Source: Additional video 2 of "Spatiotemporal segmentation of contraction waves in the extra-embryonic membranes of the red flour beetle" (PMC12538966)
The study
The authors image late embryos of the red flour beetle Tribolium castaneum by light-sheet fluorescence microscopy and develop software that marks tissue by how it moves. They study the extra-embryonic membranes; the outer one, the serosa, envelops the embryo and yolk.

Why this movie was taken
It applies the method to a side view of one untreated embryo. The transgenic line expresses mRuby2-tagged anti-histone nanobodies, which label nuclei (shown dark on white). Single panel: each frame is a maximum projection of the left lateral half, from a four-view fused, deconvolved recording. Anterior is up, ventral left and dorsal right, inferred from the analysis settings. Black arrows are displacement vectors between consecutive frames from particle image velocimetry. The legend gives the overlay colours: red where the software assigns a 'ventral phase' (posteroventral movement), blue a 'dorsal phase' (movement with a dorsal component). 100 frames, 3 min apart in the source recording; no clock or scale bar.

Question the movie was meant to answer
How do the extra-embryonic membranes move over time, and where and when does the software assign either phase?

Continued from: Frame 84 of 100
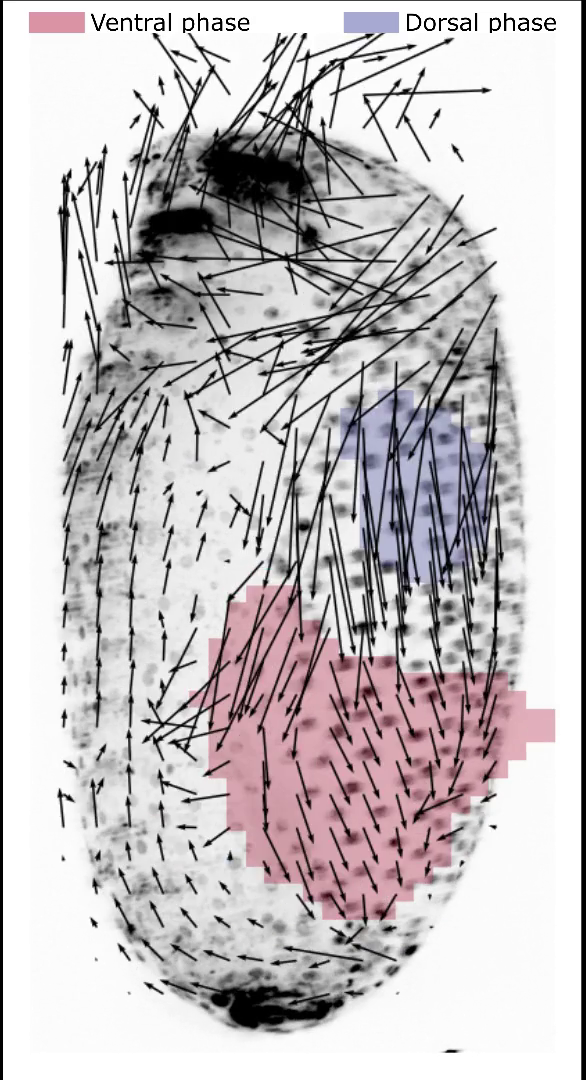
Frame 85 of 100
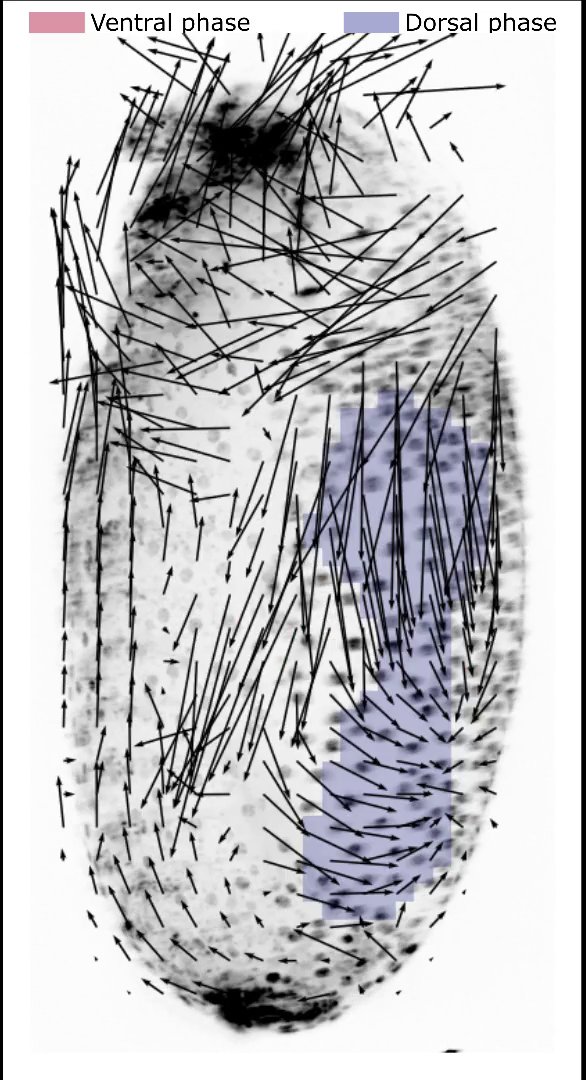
The serosa is now withdrawing from the head. The head springs anteriorly, by about 25 µm at its tip, while anterodorsal serosal nuclei move posteriorly, so cover and embryo slide apart for the first time. These nuclei pack into tight, transversely flattened rows behind a widening pale zone with few nuclei. The posterior pole stays put, so the embryo lengthens and regains about two thirds of its lost length in one interval. Serosal tension therefore probably held the embryo compressed, and its release let the head recoil.

Opposite motion makes rupture much more likely than embryo contraction alone, although no torn edge is resolved and fast motion may distort the head's fused outline. Nuclear crowding fits active serosal contraction, as known in Tribolium, but passive recoil could contribute.

The rest of the sheet follows: mid-dorsal nuclei step about 15 µm posteriorly and posterior ones about 9 µm, partly ventrally, so retraction is led from the front but already felt throughout. Ventral phase vanishes and dorsal phase spans the anterodorsal to posterior dorsolateral sheet, although nuclei there still move posteriorly with a slight ventral component; the label again runs ahead of the tissue.

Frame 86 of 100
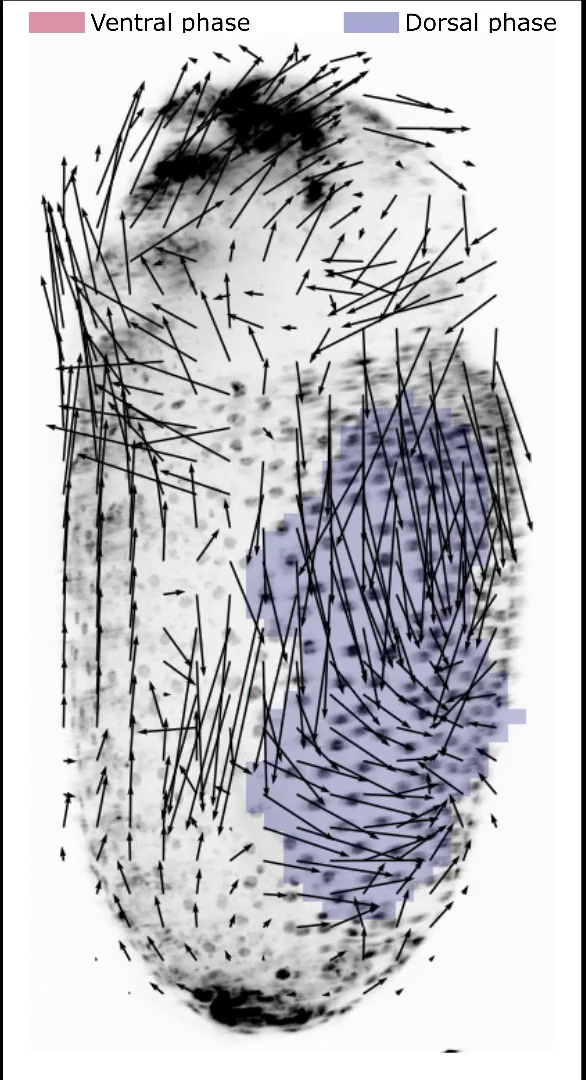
The serosa keeps withdrawing from the head, and its leading edge can now be traced. The head moves further anteriorly and slightly dorsally, while the packed anterodorsal nuclei move posteriorly. The zone between them widens and loses most of its scattered nuclei, ending at a front of serosal nuclei that crosses the flank and reaches the back. There the dorsal outline steps inward just ahead of the crowded rows, as if the contracting sheet were piling up into a collar around the yolk. This makes rupture very likely, although the tear itself remains unresolved.

Anteroventral lobes now stand out separately, probably mouthparts or limb-bearing segments freed from compression. The posterior pole stays fixed and posterior serosal nuclei barely shift, so retraction is still led from the front. Dorsal phase spreads ventrally over the lateral sheet and to the back, announcing wider recruitment. Vectors at the head regain order and agree with its anterodorsal shift, but those across the cleared zone still conflict. The pale surface is probably amnion over yolk, or embryonic flank.

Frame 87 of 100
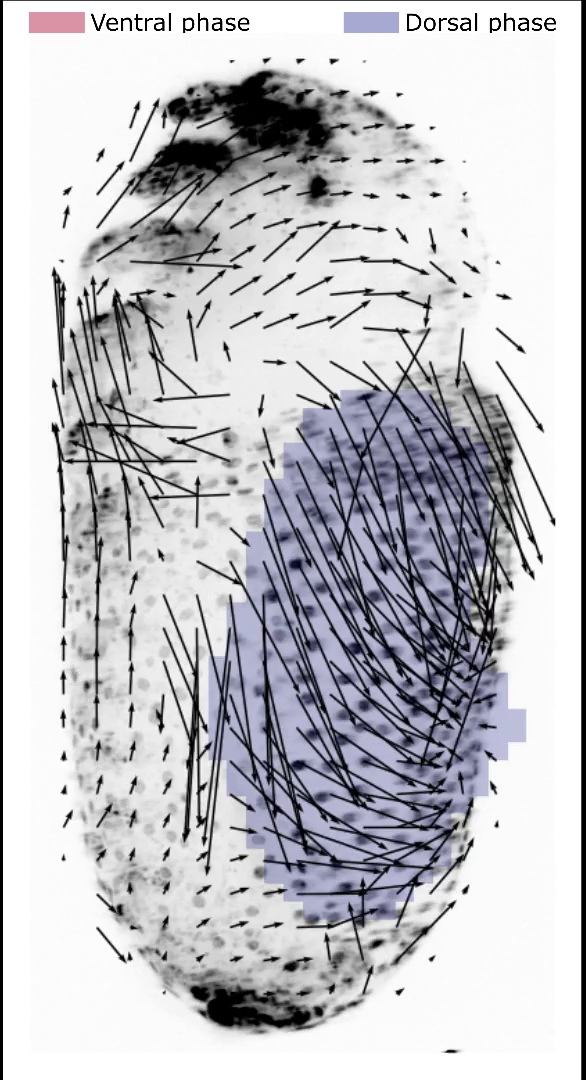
The serosa keeps retracting, and the front has advanced along both back and flank. Its leading nuclei move posteriorly by roughly 15 µm on the back, and the inward step in the dorsal outline moves with them, so the collar around the yolk is sliding backward while its crowded rows stay packed. On the ventral side another indentation appears behind the earlier lobes, which now have crisp, curved edges and sit slightly further forward. They are probably successive appendage-bearing segments being uncovered.

The head's recoil has slowed: it gains only a little length, and the dense spot behind it hardly moves, as expected once stored compression is mostly spent. Continued serosal retraction despite this favours active contraction over passive recoil alone. The posterior end of the sheet now moves the other way: nuclei near the posterior pole step about 6 µm anterodorsally, so the serosa shortens from both ends. Dorsal phase spreads further ventrally and its vectors turn posterodorsal, probably announcing convergence toward the back. Vectors over the cleared surface now agree, pointing dorsally or anterodorsally; those at the ventrolateral front still conflict and remain unreliable.

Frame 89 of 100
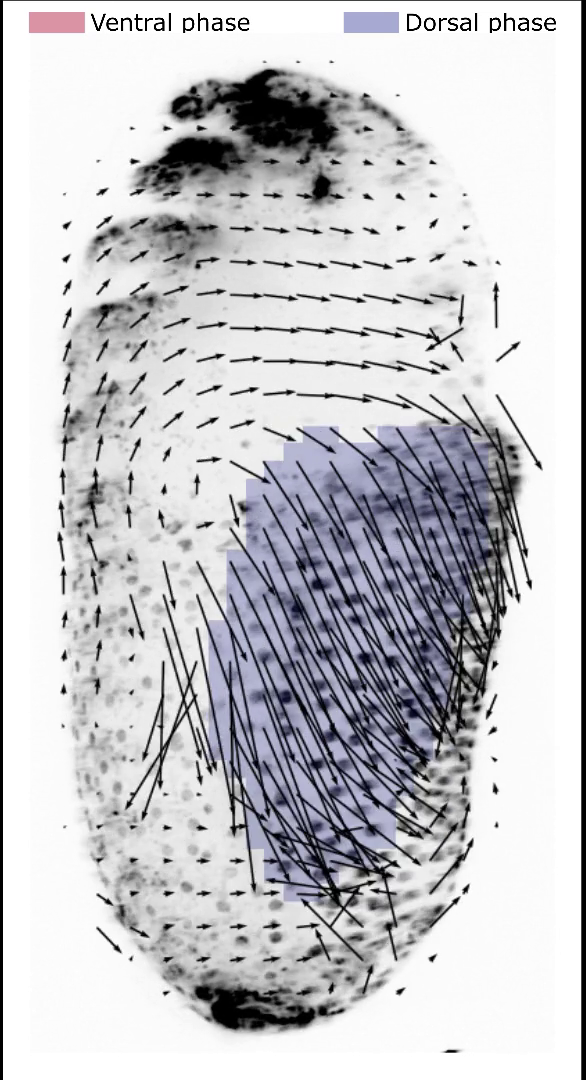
The serosa keeps sliding back over the yolk, and its leading edge is now heaping up dorsally. The front advances steadily on back and flank over both intervals, by about 13 µm each on the back, and stands roughly two fifths of the way from head to tail. Its nuclei blur into a dense band that projects as a ridge, while the dorsal outline just behind draws inward. This suggests a contracting, thickening rim squeezing the yolk, though nuclei alone cannot separate contraction from folding.

The head barely moves, so its recoil is essentially finished while retraction persists, strengthening the case for active serosal pulling. The freed ventral segments settle slightly dorsally. Vectors across the cleared surface now point coherently toward the back, probably announcing that amnion or flank is being drawn dorsally behind the serosa; too few nuclei show there to confirm it.

Lateral nuclei farther back move about 5–7 µm per interval, mostly dorsally, and those near the posterior pole also edge anteriorly. Dorsal phase recedes with the front and also leaves the posterior dorsal edge, where crowded, flattened nuclei lie beside anterodorsal vectors, consistent with converging tissue.

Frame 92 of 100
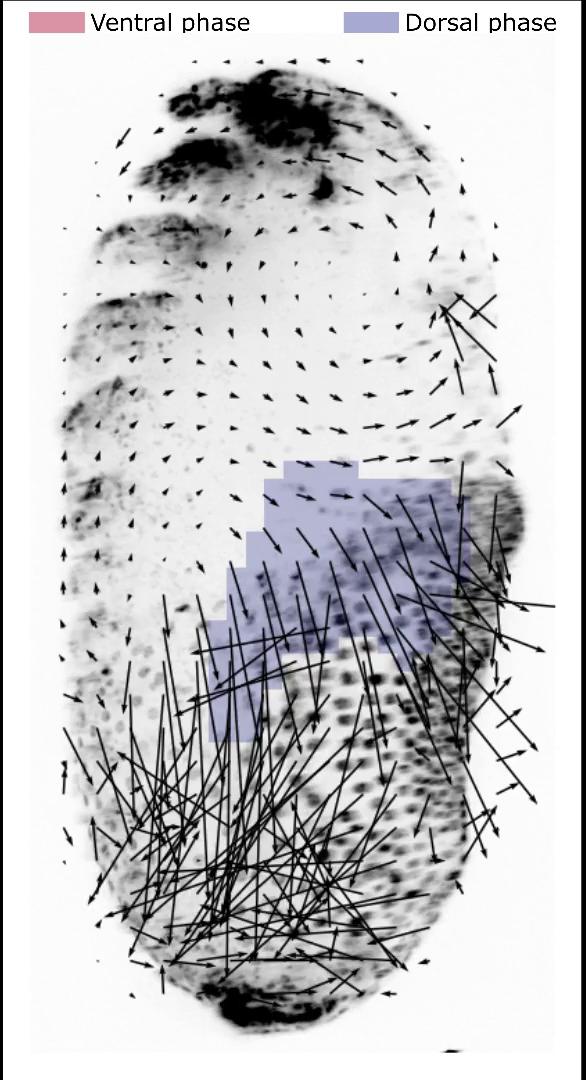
The serosa keeps withdrawing while its posterior sheet now gathers toward the back. The front retreats steadily on back and flank, by a few nuclear diameters dorsally over about 9 minutes, and its crowded rim still bulges as a collar with the dorsal outline pinched in behind it. Farther back, serosal nuclei shift dorsally and pack into transversely flattened rows, so convergence is no longer confined to the leading edge. That fits active contraction spreading through the sheet, though pulling and folding by the rim could contribute.

More rounded ventral segments stand out in series and settle slightly dorsally, while the head stays put. This modestly supports the dorsal drawing predicted earlier, but vectors across the cleared surface have since weakened, so that movement is probably easing.

Dorsal phase shrinks to a band near the front even though retraction continues. Posterior vectors cross chaotically, so matching has probably failed there, and missing overlay does not mean still tissue.

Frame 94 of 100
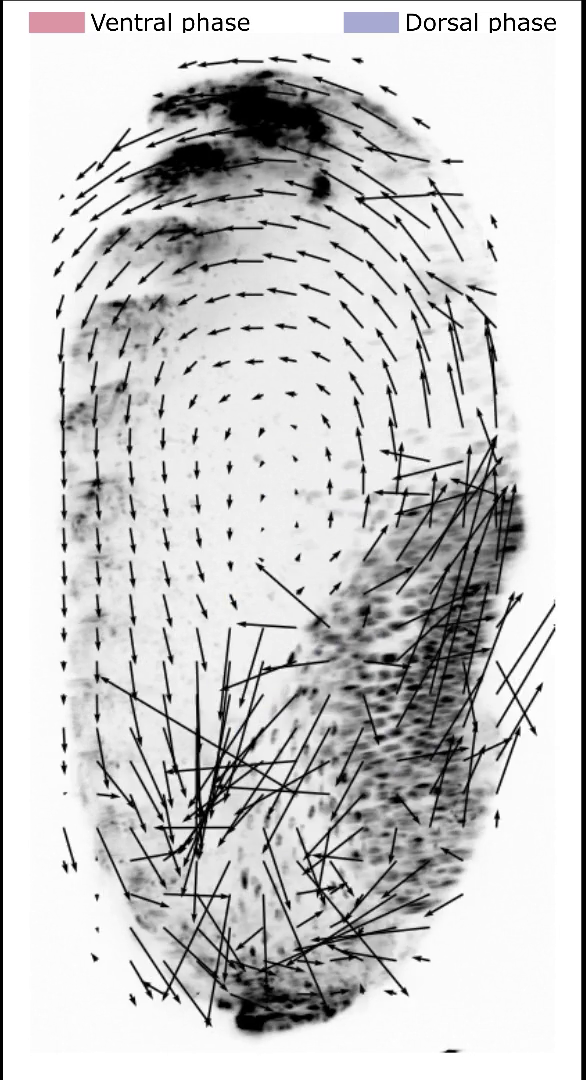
The serosa now collapses toward the back. Over the first 3 minutes its lateral sheet only edges dorsally; in the next 3 it snaps away from the posterior flank, and its edge comes to run obliquely from mid-back to near the posterior pole. Nuclei pack densely into transversely flattened rows, while the front on the back barely advances. Retraction has thus shifted from backward sliding to dorsal gathering, probably toward the dorsal organ that internalises the serosa in Tribolium. Active contraction, helped by sudden release of posterior or ventral tension, would explain the speed; in Tribolium the posterior edge is known to squeeze the abdomen and then clear it quickly, a step that needs the serosa (PMC4786423).

The uncovered posterior flank shows sparse, anteroposteriorly elongated nuclei, possibly amnion or stretched flank epithelium.

Dorsal phase vanishes at this strongest dorsal step. The arrows do not record the snap: those crossing chaotically over the posterior sheet just before it show that matching failed, and those over the serosa now already point anteriorly. Elsewhere vectors circulate coherently: anteriorly along the back, ventrally at the head, posteriorly along the ventral side. The head shifts slightly ventrally, so the embryo may be starting to turn within the eggshell, though registration could contribute.

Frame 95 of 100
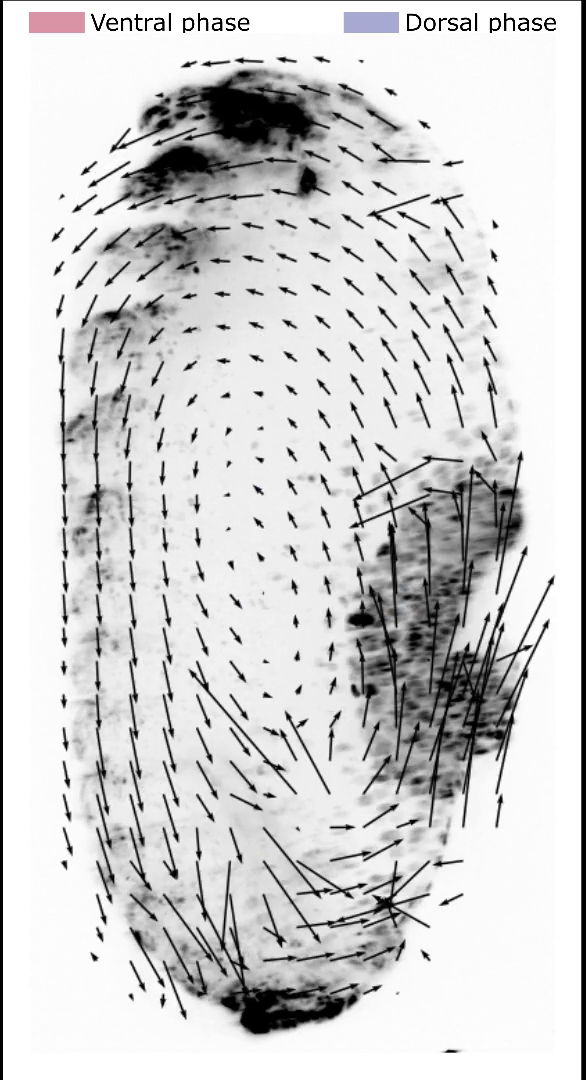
The serosa draws together into a compact dorsal patch, its posterior part now moving fastest. In one interval its posterior edge leaves the region near the posterior pole and shifts far anterodorsally, while the front on the back stays almost in place, so the sheet shortens toward mid-back. Its lateral edge becomes nearly parallel to the long axis, with a few very dark clumps where nuclei probably overlap in a folded rim. The dorsal outline now indents between two crowded lobes, suggesting that the sheet is buckling as it contracts, perhaps an early step toward the dorsal organ.

Pale, transversely stretched nuclei cover the uncovered posterior flank, as if amnion or flank epithelium were being pulled dorsally behind the serosa.

Vectors over the serosa now agree on anterior motion, so some earlier anterodorsal arrows there announced this step instead of simply failing. The head moves slightly further ventrally and the posterior pole slightly dorsally, supporting a small turn, though registration remains possible. Neither phase is assigned despite strong movement.

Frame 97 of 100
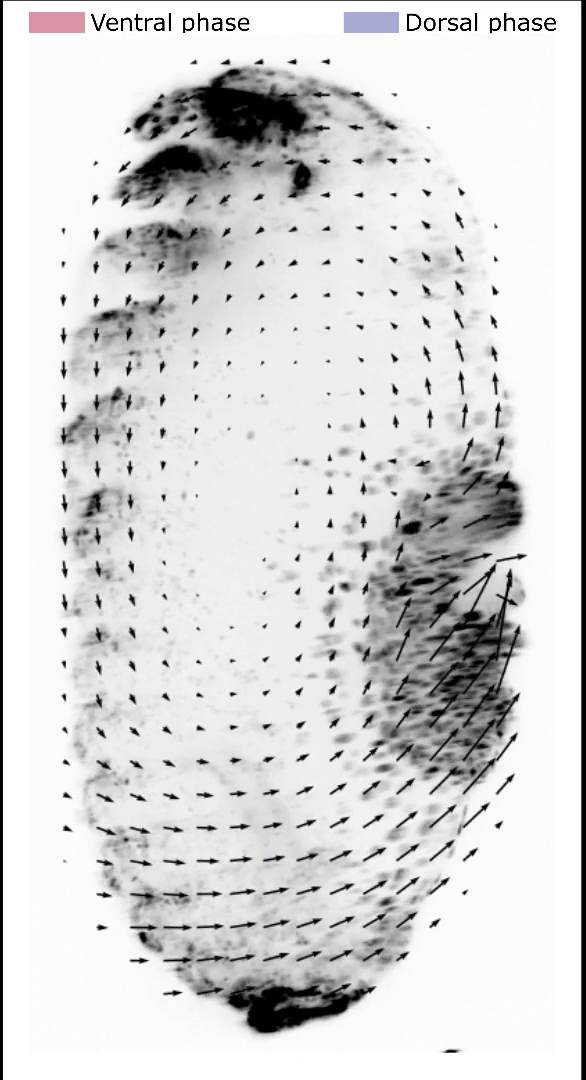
The serosa keeps condensing into a compact dorsal mass, but its collapse is slowing. Its lateral edge draws dorsally, more in the first 3 minutes than the next, while the front on the back and the posterior margin hardly move. The posterior lobe's dorsal surface swings anteriorly toward the anterior lobe, narrowing the indentation between them. Very dark clumps, probably overlapping or compacted nuclei, now also lie beside this cleft. The sheet is therefore probably folding inward as well as shrinking, as expected before dorsal-organ formation, but internalisation is not yet visible.

Large, pale nuclei follow the crowded edge dorsally, strengthening the idea that amnion or flank epithelium remains attached and is pulled behind the serosa. Vectors now agree across the posterior flank, pointing dorsally and then anterodorsally into the patch. Around the head they weaken, and its ventral shift becomes slight, so the apparent turn is easing. The software still assigns neither phase, despite clear dorsally directed motion.

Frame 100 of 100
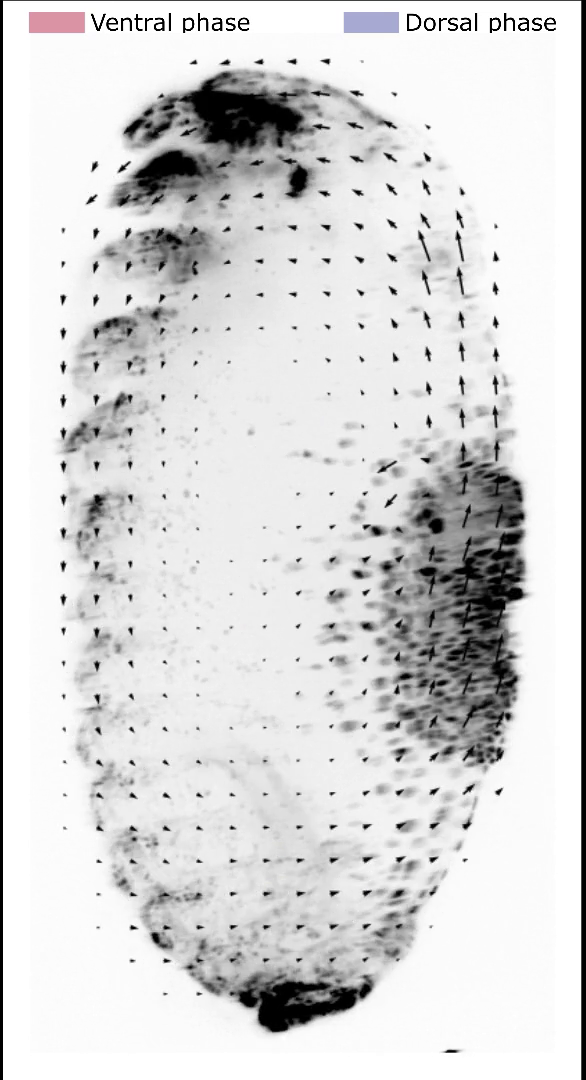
The serosa closes the cleft between its two lobes and ends as one compact dorsal mass. Closure is fast: within 3 minutes the posterior lobe meets the anterior one, leaving a seam of very dark, probably overlapping nuclei that reaches the dorsal surface. The lateral edge and a dark clump beside it then creep dorsally and the posterior margin edges anteriorly, so compaction continues slowly. The sheet has probably folded on itself as it contracts toward a dorsal organ, but its nuclei remain at the surface and no sinking is visible before recording ends.

Pale nuclei still border the mass, consistent with attached amnion or flank epithelium being drawn up; the back is not yet closed by embryonic flank. Flank vectors weaken, and those over the mass turn from anterodorsal to anterior, while the head drifts only slightly ventrally.

Neither phase is assigned: the overlay caught the earlier pulses and early retraction, but missed this final dorsal gathering.

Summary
The serosa is a thin epithelium under tension around embryo and yolk. For over an hour it only jostled. Its nuclei then made five posteroventral pulses before opening, near 78, 129, 162, 195 and 222 minutes (frames 29–30, 46–47, 56–59, 68–69, 77–78; the first three frames are one time point). Each began or peaked within two or three frames, moved nuclei by roughly 5–15 µm per interval and recoiled more slowly, with neighbours kept. The pull also reached the head: in steps near 204–210 and 225 minutes (frames 71–73, 78), head and cover moved posteriorly together, shortening the embryo by about 6% (some 37 µm). At about 243–246 minutes (frames 84–85) the anteroventral contour broke up, the head sprang anteriorly and the serosa slid posteriorly. The membranes had therefore very probably ruptured, although no tear was resolved. The serosal edge then retreated over the yolk at roughly 4 µm per minute until about 270 minutes, its rim crowding into a collar. Near 273–276 minutes (frames 94–95) the posterior sheet snapped dorsally. The serosa folded into a compact dorsal mass by about 285 minutes (frame 98), probably contracting actively, as known in Tribolium. Dorsal-organ internalisation and dorsal closure were not seen.

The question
The movie answers this partly. Serosal movement is clear: pulsing, anterior retraction, withdrawal, then dorsal gathering. Ventral phase marks dorsolateral serosa at frames 26–29, 42–46, 53–57, 64–68, 73–77 and 80–84; the last precedes the posteroventral step of the sheet as the membranes open. Dorsal phase marks recoils (frames 30–36, 46–52, 56–64), then recoil mixed with anterior retraction (68–73, 77–81), then withdrawal (83–93), receding with the serosal front and vanishing by frame 94. Dorsal phase therefore covers different processes, and final gathering (94–100) is unmarked. Arrows peak about two frames (6 minutes) before the nuclei move, so the overlay announces motion and should not be read as its time; crossing vectors at frames 83–94 are unreliable. The published legend counts four waves before rupture and one after, whereas nuclei here show five pulses before opening, the first small and mainly posterior, so the count depends on the threshold or grouping. Amnion is not separately labelled, and only one side of one embryo is shown.

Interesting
1. Pulses recur before withdrawal, about 50, 33, 33 and 27 minutes apart. Nuclei near the posterior pole tend to move and stop first, while the mid-flank lags by an interval. Posterior-to-anterior waves over the yolk are known from insects during early dorsal closure (PMC3828757). Repeated loading may weaken the attached membranes until they open. The recurrence is fairly certain; its cause and role are not. Imaging myosin in serosa, amnion and yolk, with laser cuts between pulses, would test this.

2. The embryo shortens before opening, then its head recoils within minutes (frames 71–87). The serosa may compress the embryo, which stores elastic energy; in Tc-zen2 RNAi embryos the serosa contracts without rupture and the head is displaced from the anterior pole (PMC4786423). I am fairly confident of the recoil, less so of serosal tension as its cause. Cutting the serosa early should trigger recoil; blocking its contractility should prevent shortening.

3. Large, pale nuclei trail the serosal edge dorsally and still border the final mass (frames 95–100). They are probably attached amnion: in Tribolium the amnion follows in the serosa's wake as provisional yolk cover, and its cells beside the serosa are stretched toward the back (PMC3828757). Stretched flank epithelium or uncrowded serosa remains possible. Confidence is moderate; amnion-specific and serosa-specific reporters would decide.

